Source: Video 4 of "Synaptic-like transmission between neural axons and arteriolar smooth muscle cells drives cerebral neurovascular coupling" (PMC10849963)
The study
The authors ask how signals from active neurons reach the arteriolar smooth muscle cells (aSMCs) of the mouse brain, and whether NMDA-type glutamate receptors on these cells play any part.

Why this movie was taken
It is part of the functional testing of cultured primary mouse brain aSMCs, without neurons stimulating them. Cells express the calcium sensor GCaMP6s (green, brighter when calcium rises) and were imaged on a spinning-disk confocal microscope, one image every 1.5 s according to the methods. A title card comes first, then labelled footage; the last section is labelled Glutamate+D-AP5. D-AP5 blocks NMDA receptors. Other sections probably show vehicle or glutamate alone, but their labels were not seen. The paper used 500 µM or 1 mM glutamate, with glycine as co-agonist; which dose is filmed is not stated. The clock reads 02:28 at the end, probably min:s, and may restart in each section. Scale bar 15 µm.

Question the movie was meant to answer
Does calcium in these cells change with glutamate, in what form and where in the cell, and does D-AP5 make any difference?

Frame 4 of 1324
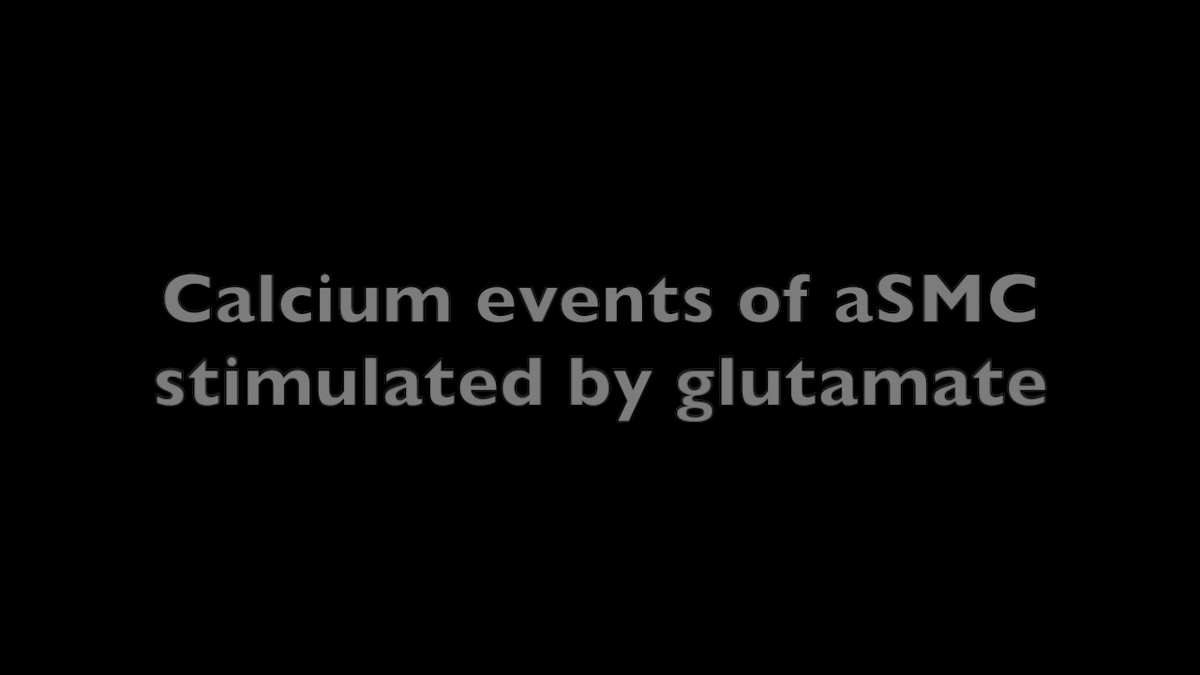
Arteriolar smooth muscle cells wrap brain arterioles and set their diameter, and calcium is their main control signal. In smooth muscle generally, a cell-wide calcium rise, fed by voltage-gated channels or by IP3-driven release from the sarcoplasmic reticulum, activates myosin through calmodulin and tightens the vessel. Brief local release near the membrane can do the opposite, opening potassium channels that hyperpolarize and relax the cell. Where calcium rises, and for how long, therefore matters as much as whether it rises.

Here the cells are cultured without neurons, so any response to added glutamate should come from the muscle cells' own receptors. NMDA receptors, which need glutamate plus glycine and pass calcium, are one candidate; metabotropic receptors that release stored calcium are another. GCaMP6s will report cytosolic calcium, though its slow decay and the 1.5 s sampling will blur the fastest events. D-AP5 competes with glutamate at NMDA receptors, so events that disappear under it would point to those receptors, while surviving ones would suggest another source or spontaneous activity.

No cells are visible yet: the frame carries only the title, which announces calcium events stimulated by glutamate. Resting calcium and any response therefore remain unknown.

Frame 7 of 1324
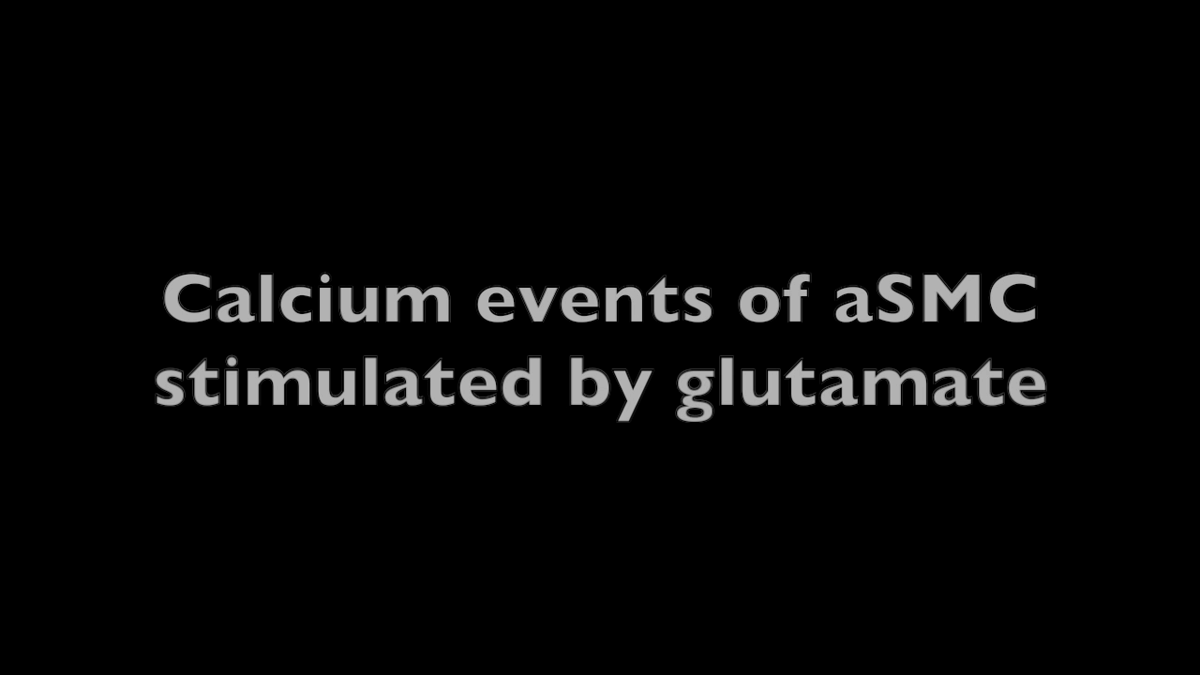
The smooth muscle cells are still out of view, so this interval says nothing about their calcium: only the title card has brightened as it fades in, and no GCaMP6s signal has been shown. The resting state and any glutamate response remain open.

When the cells appear, the first thing to establish is how active they are before or without glutamate. Cultured smooth muscle often shows spontaneous calcium release, and cells taken out of the vessel wall can lose part of their contractile character, which may shift the balance from voltage-gated entry toward store release. The title's word "events" suggests discrete transients rather than one sustained rise, but that is the authors' wording and not yet something the cells have shown.

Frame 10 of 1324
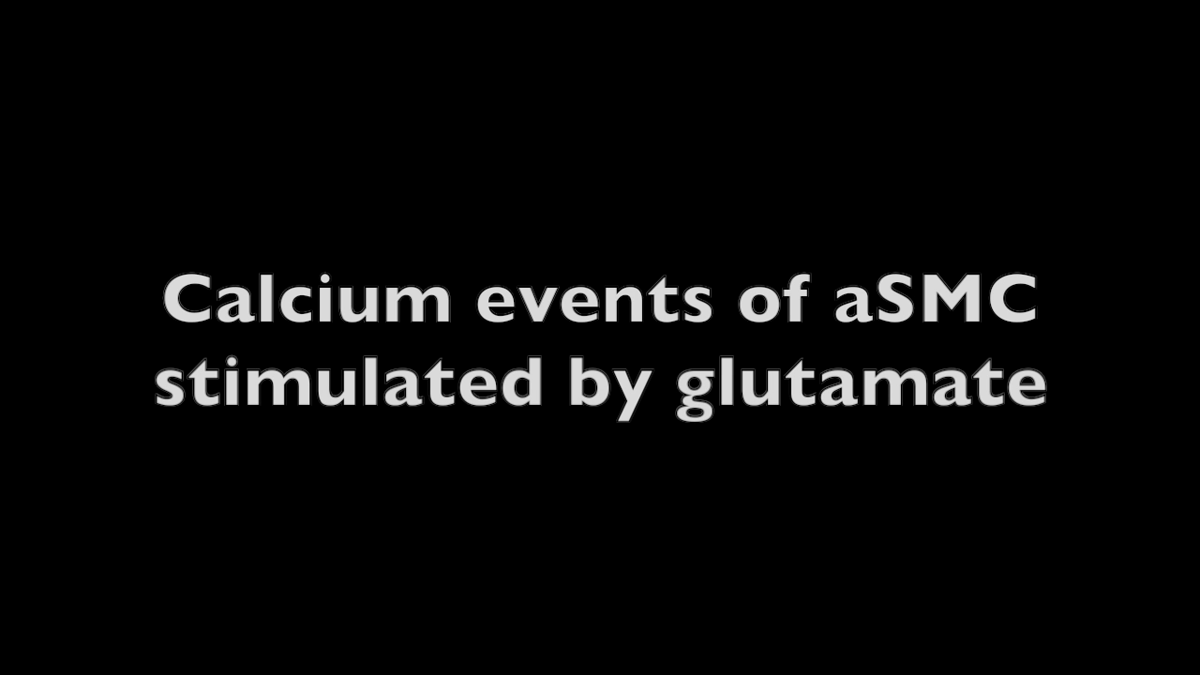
The smooth muscle cells have still not been shown; only the title card has brightened further, so their resting calcium and any glutamate response remain unknown.

One point to carry into the footage is how NMDA receptors could work in a cell like this. In neurons, extracellular magnesium plugs the channel near resting voltage, so glutamate and glycine pass little current until the cell depolarizes. Smooth muscle in a pressurized arteriole is partly depolarized, but cultured cells lack that pressure, and their membrane potential here is not known. If the muscle cells do admit calcium through these receptors, they might use subunits that magnesium blocks weakly, such as GluN2C, GluN2D or GluN3, or the bath might be low in magnesium; both are guesses that GCaMP6s signal alone could not separate.

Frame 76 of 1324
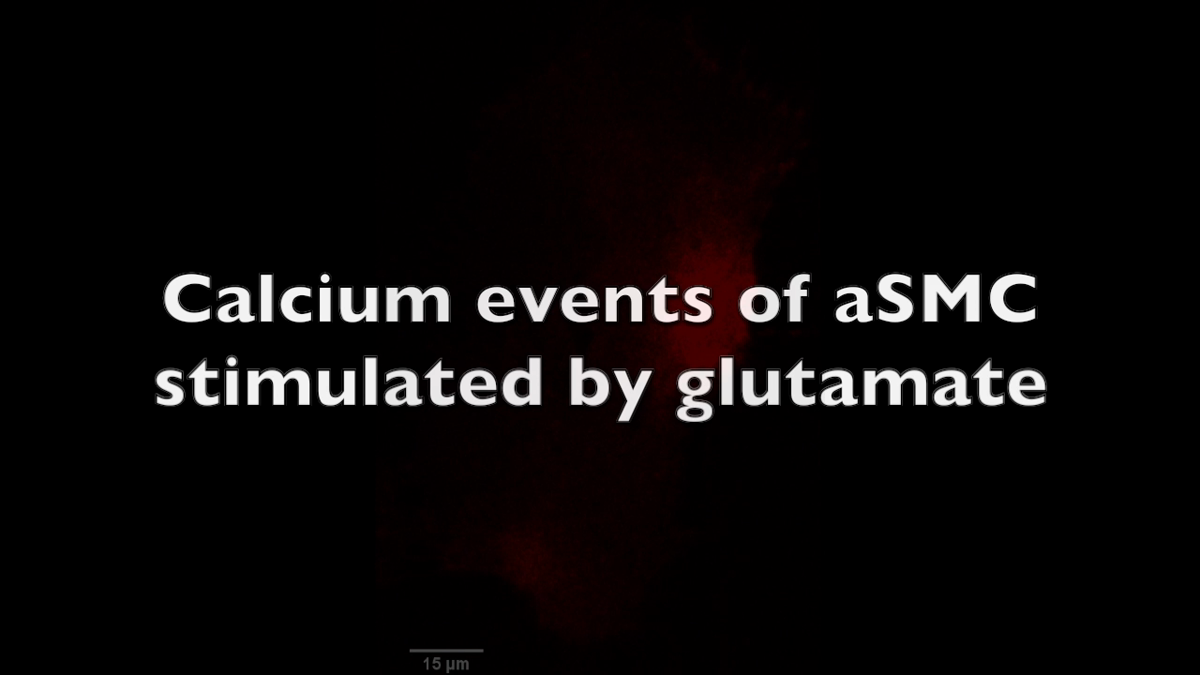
A cultured smooth muscle cell, or possibly two overlapping ones, is now faintly in view, spread thin over roughly 120 µm by the scale bar. That broad, flat form is typical of smooth muscle freed from the vessel wall and grown on a hard surface, unlike the narrow cell that wraps an arteriole.

The signal is strongest in a patch about 20 µm across beside one edge, with a weaker patch near the far end. It appears in a different channel from the one described for GCaMP6s, so it may be a steady marker of the cells, perhaps a genetic smooth muscle label, and should not yet be read as calcium. If it is a cytosolic marker, the bright patches are probably thicker regions, perhaps around nuclei, where more protein lies in the light path.

The brightening comes from the title cross-fading into footage, so no calcium event has been shown, and the treatment is still unlabelled.

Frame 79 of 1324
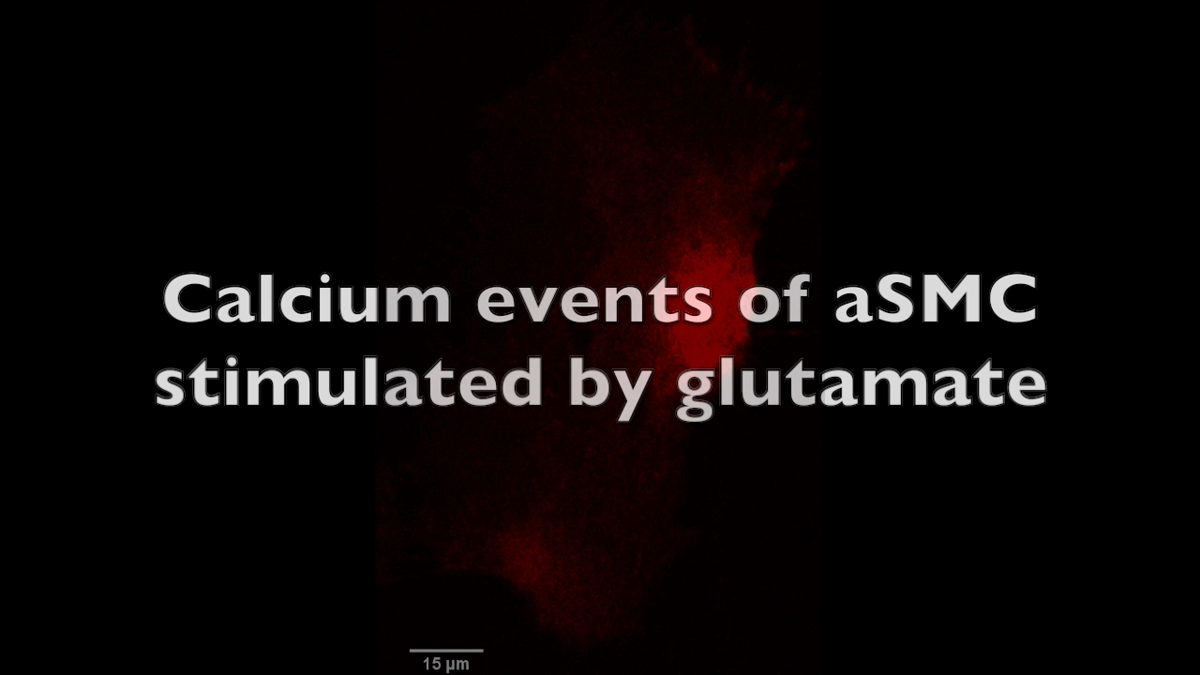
The smooth muscle cell is seen here as one still image, so no calcium event or movement could show. Its whole outline brightens in step, with the same fine grain from frame to frame, as the title fades out.

The clearer view does support the reading of a marker that fills the cell. The signal reaches thin, ragged points along the upper margin, probably adhesion sites or retraction fibres where the flattened cell grips the surface. The brightest patch, about 15 by 25 µm, is fairly even and contains small dark spots of 1–2 µm or less. These are probably vesicles or other organelles that exclude a soluble protein. No dark nucleus stands out within it, which would fit a fluorescent protein that enters the nucleus, with the cell thickest there. Neither the treatment nor the resting GCaMP6s level has been shown.

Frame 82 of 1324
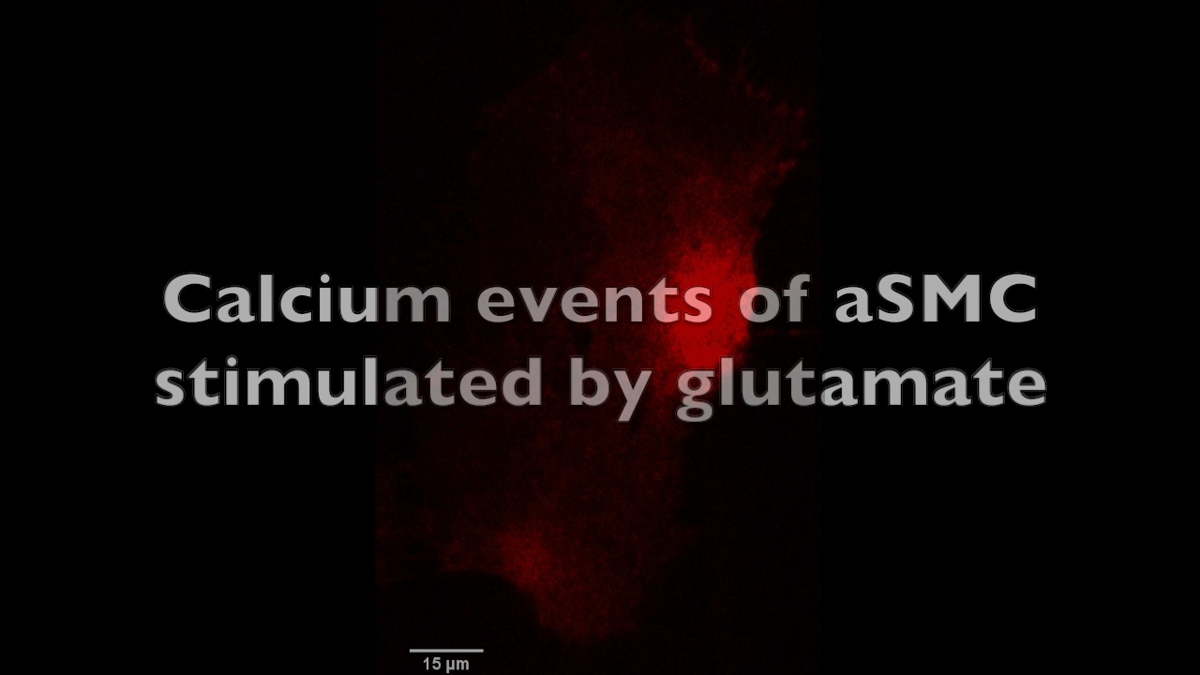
The smooth muscle cell is still the same single image, brightened as the title fades, so its fixed outline, ragged adhesive margin and dark spots say nothing about whether it is contracting or signalling. Even in running footage, a cell gripping a stiff surface can build tension without shortening, so a steady outline would be weak evidence of relaxation.

The signal falls off gradually from the bright patch into the surrounding thin sheet, which fits a soluble protein following cell thickness better than a local calcium release site. This matters for later reading: the thick region will probably look brighter in GCaMP6s too, so a response should be judged as change from each region's own baseline. The treatment remains unlabelled.

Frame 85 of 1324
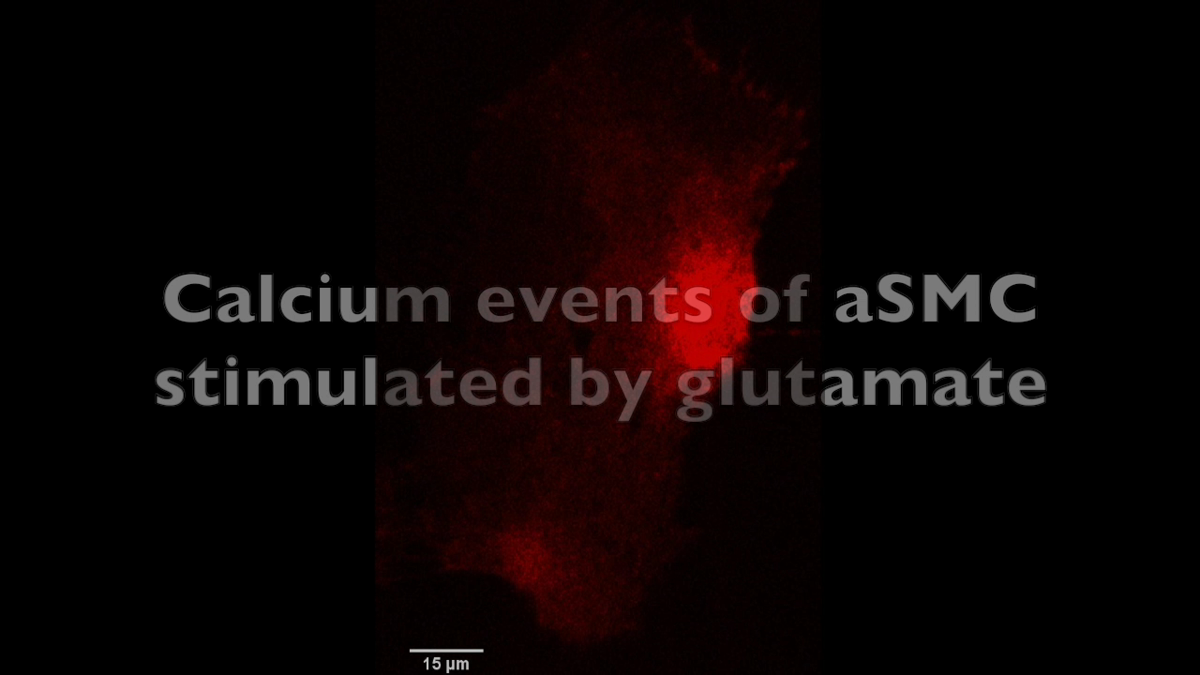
The smooth muscle cell remains one still image: its thick region, thin sheet and lower patch brighten together only because the title is fading, so the absence of a wave or contraction carries no biological information.

As the footage nears full strength, a faint beaded line about 10 µm long shows beyond the edge beside the thick region. It was already present, so it is not new outgrowth. It is probably a retraction fibre left where the cell was once attached, or a fine process.

The brightest patch now looks almost flat and may be clipped at the display limit. That weakens my earlier inference that the marker enters the nucleus. If thick regions clip this easily, the thinner cytoplasm will be the safer place to judge responses. Treatment and GCaMP6s baseline remain unshown.

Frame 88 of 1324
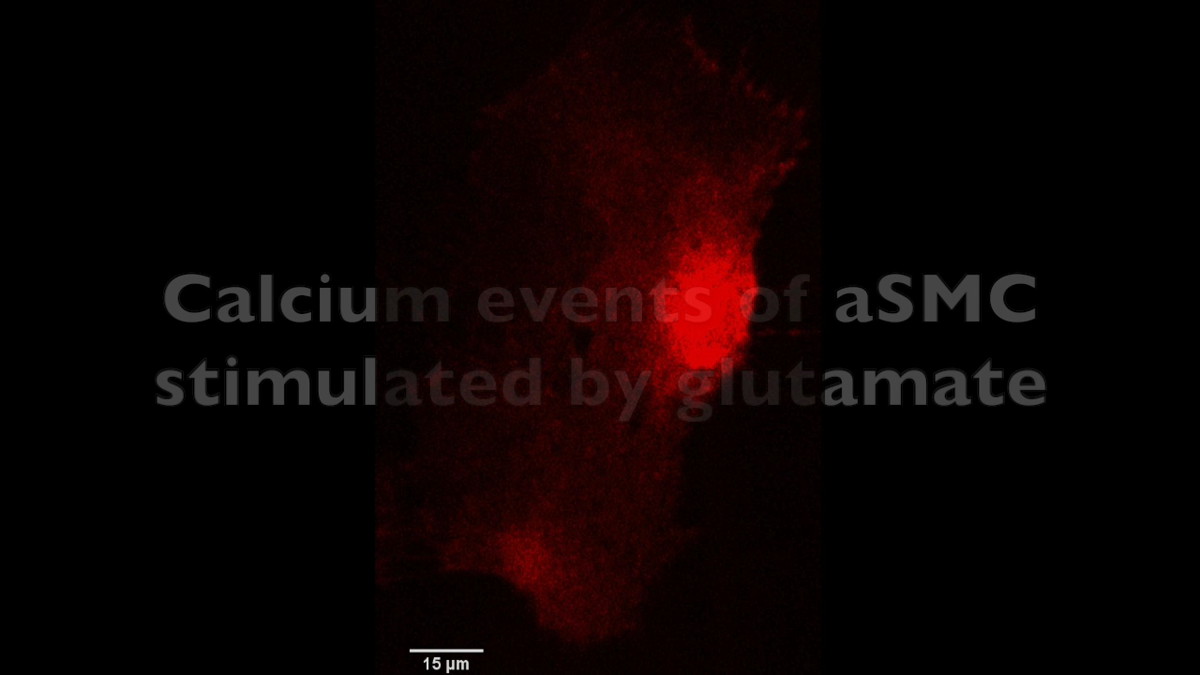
The smooth muscle cell is still shown as the same single image, so its unchanged regions, adhesive margin and beaded fibre cannot be read as calcium quiet or as relaxation.

The thin cytoplasm is now clear enough to show a dark spot of about 3–4 µm near the middle of the cell, larger than the organelle-sized spots in the bright patch. It could be a vacuole that excludes the protein, or a small gap where two spread cells meet. The second would fit two bright patches belonging to two cells, but no continuous border between them is visible. This matters because two cells could respond independently, whereas within one cell a calcium wave could cross between the patches. Treatment and the GCaMP6s baseline remain unshown.

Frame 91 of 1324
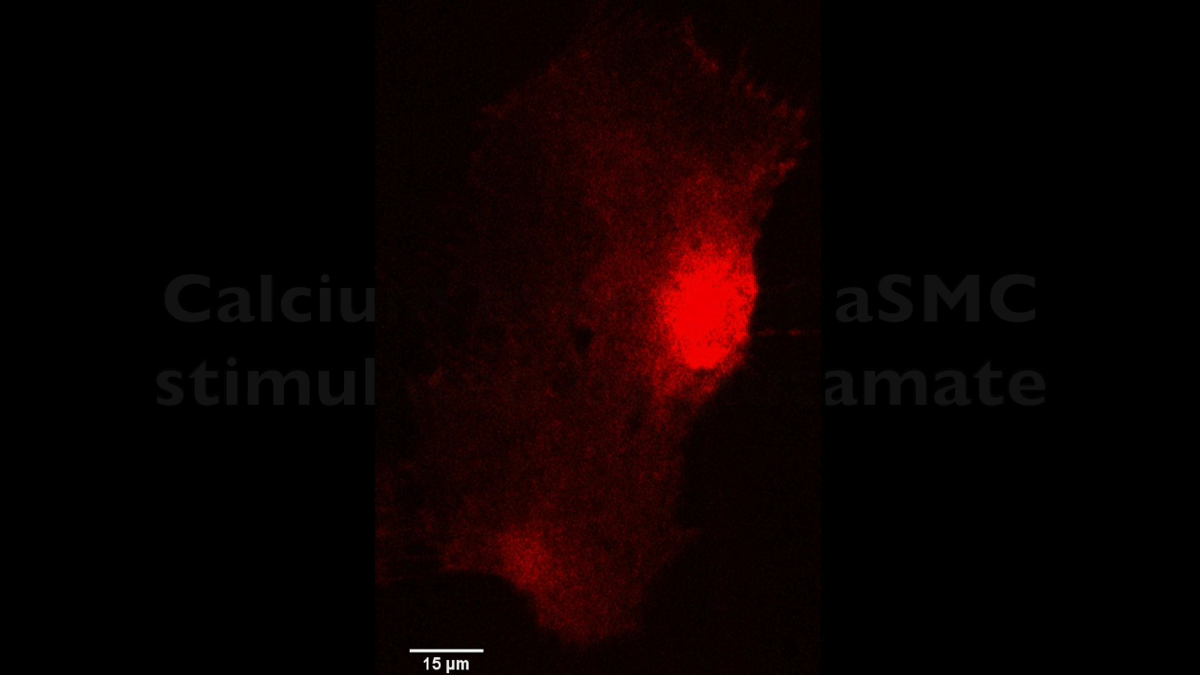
The smooth muscle cell is still the same still image, now almost clear of the title, so it shows where the marker lies but nothing about calcium or contraction.

No GCaMP6s signal can be made out anywhere in the cell. GCaMP6s is dim at the roughly 100 nM typical of resting smooth muscle, but a view carrying the cell marker alone would look the same, so this darkness cannot be read as low calcium.

The beaded fibre reaches the edge of the imaged field, so my earlier 10 µm is only a minimum length; it could be a longer process leading to an unseen neighbour as easily as a retraction fibre. The treatment is still unlabelled.

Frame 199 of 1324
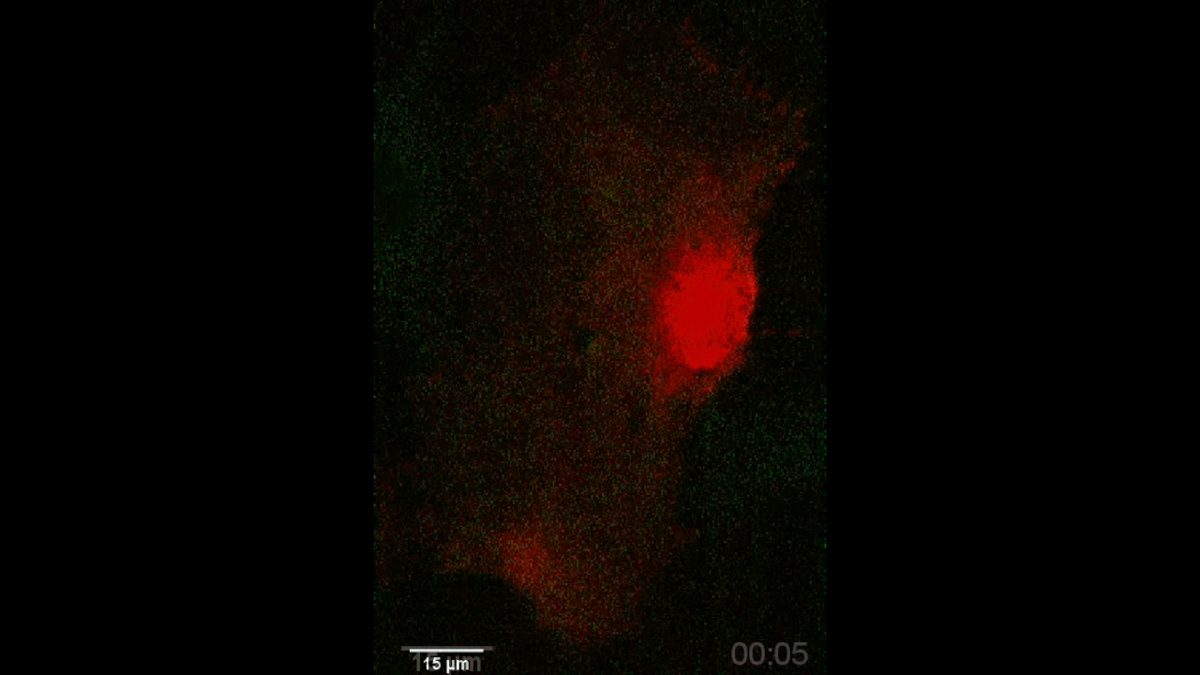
The bright cell is now identified as a smooth muscle lineage cell: the label calls it tdTomato-positive, from an SMACreER:Ai14 brain. In such mice, Cre active in cells using the smooth muscle actin promoter permanently switches on tdTomato, so the label persists even if culture weakens the contractile state. The signal therefore marks identity, not calcium, and the missing GCaMP6s signal so far reflected a marker-only view. tdTomato, a tandem dimer of about 54 kDa, fills the cytosol and would probably enter the nucleus only slowly.

Faint, grainy GCaMP6s signal is now coming in as the calcium footage fades up, with its clock at 00:05. Some of it lies inside the marked cell, but two diffuse areas at the sides lie outside its outline, so neighbouring cells without tdTomato probably carry the sensor too. Two small, weak spots may be resting fluorescence, and no calcium event can be claimed. The two views cover the same field, yet their 15 µm bars differ by about a quarter, so sizes are uncertain by that much. The treatment is still unlabelled.

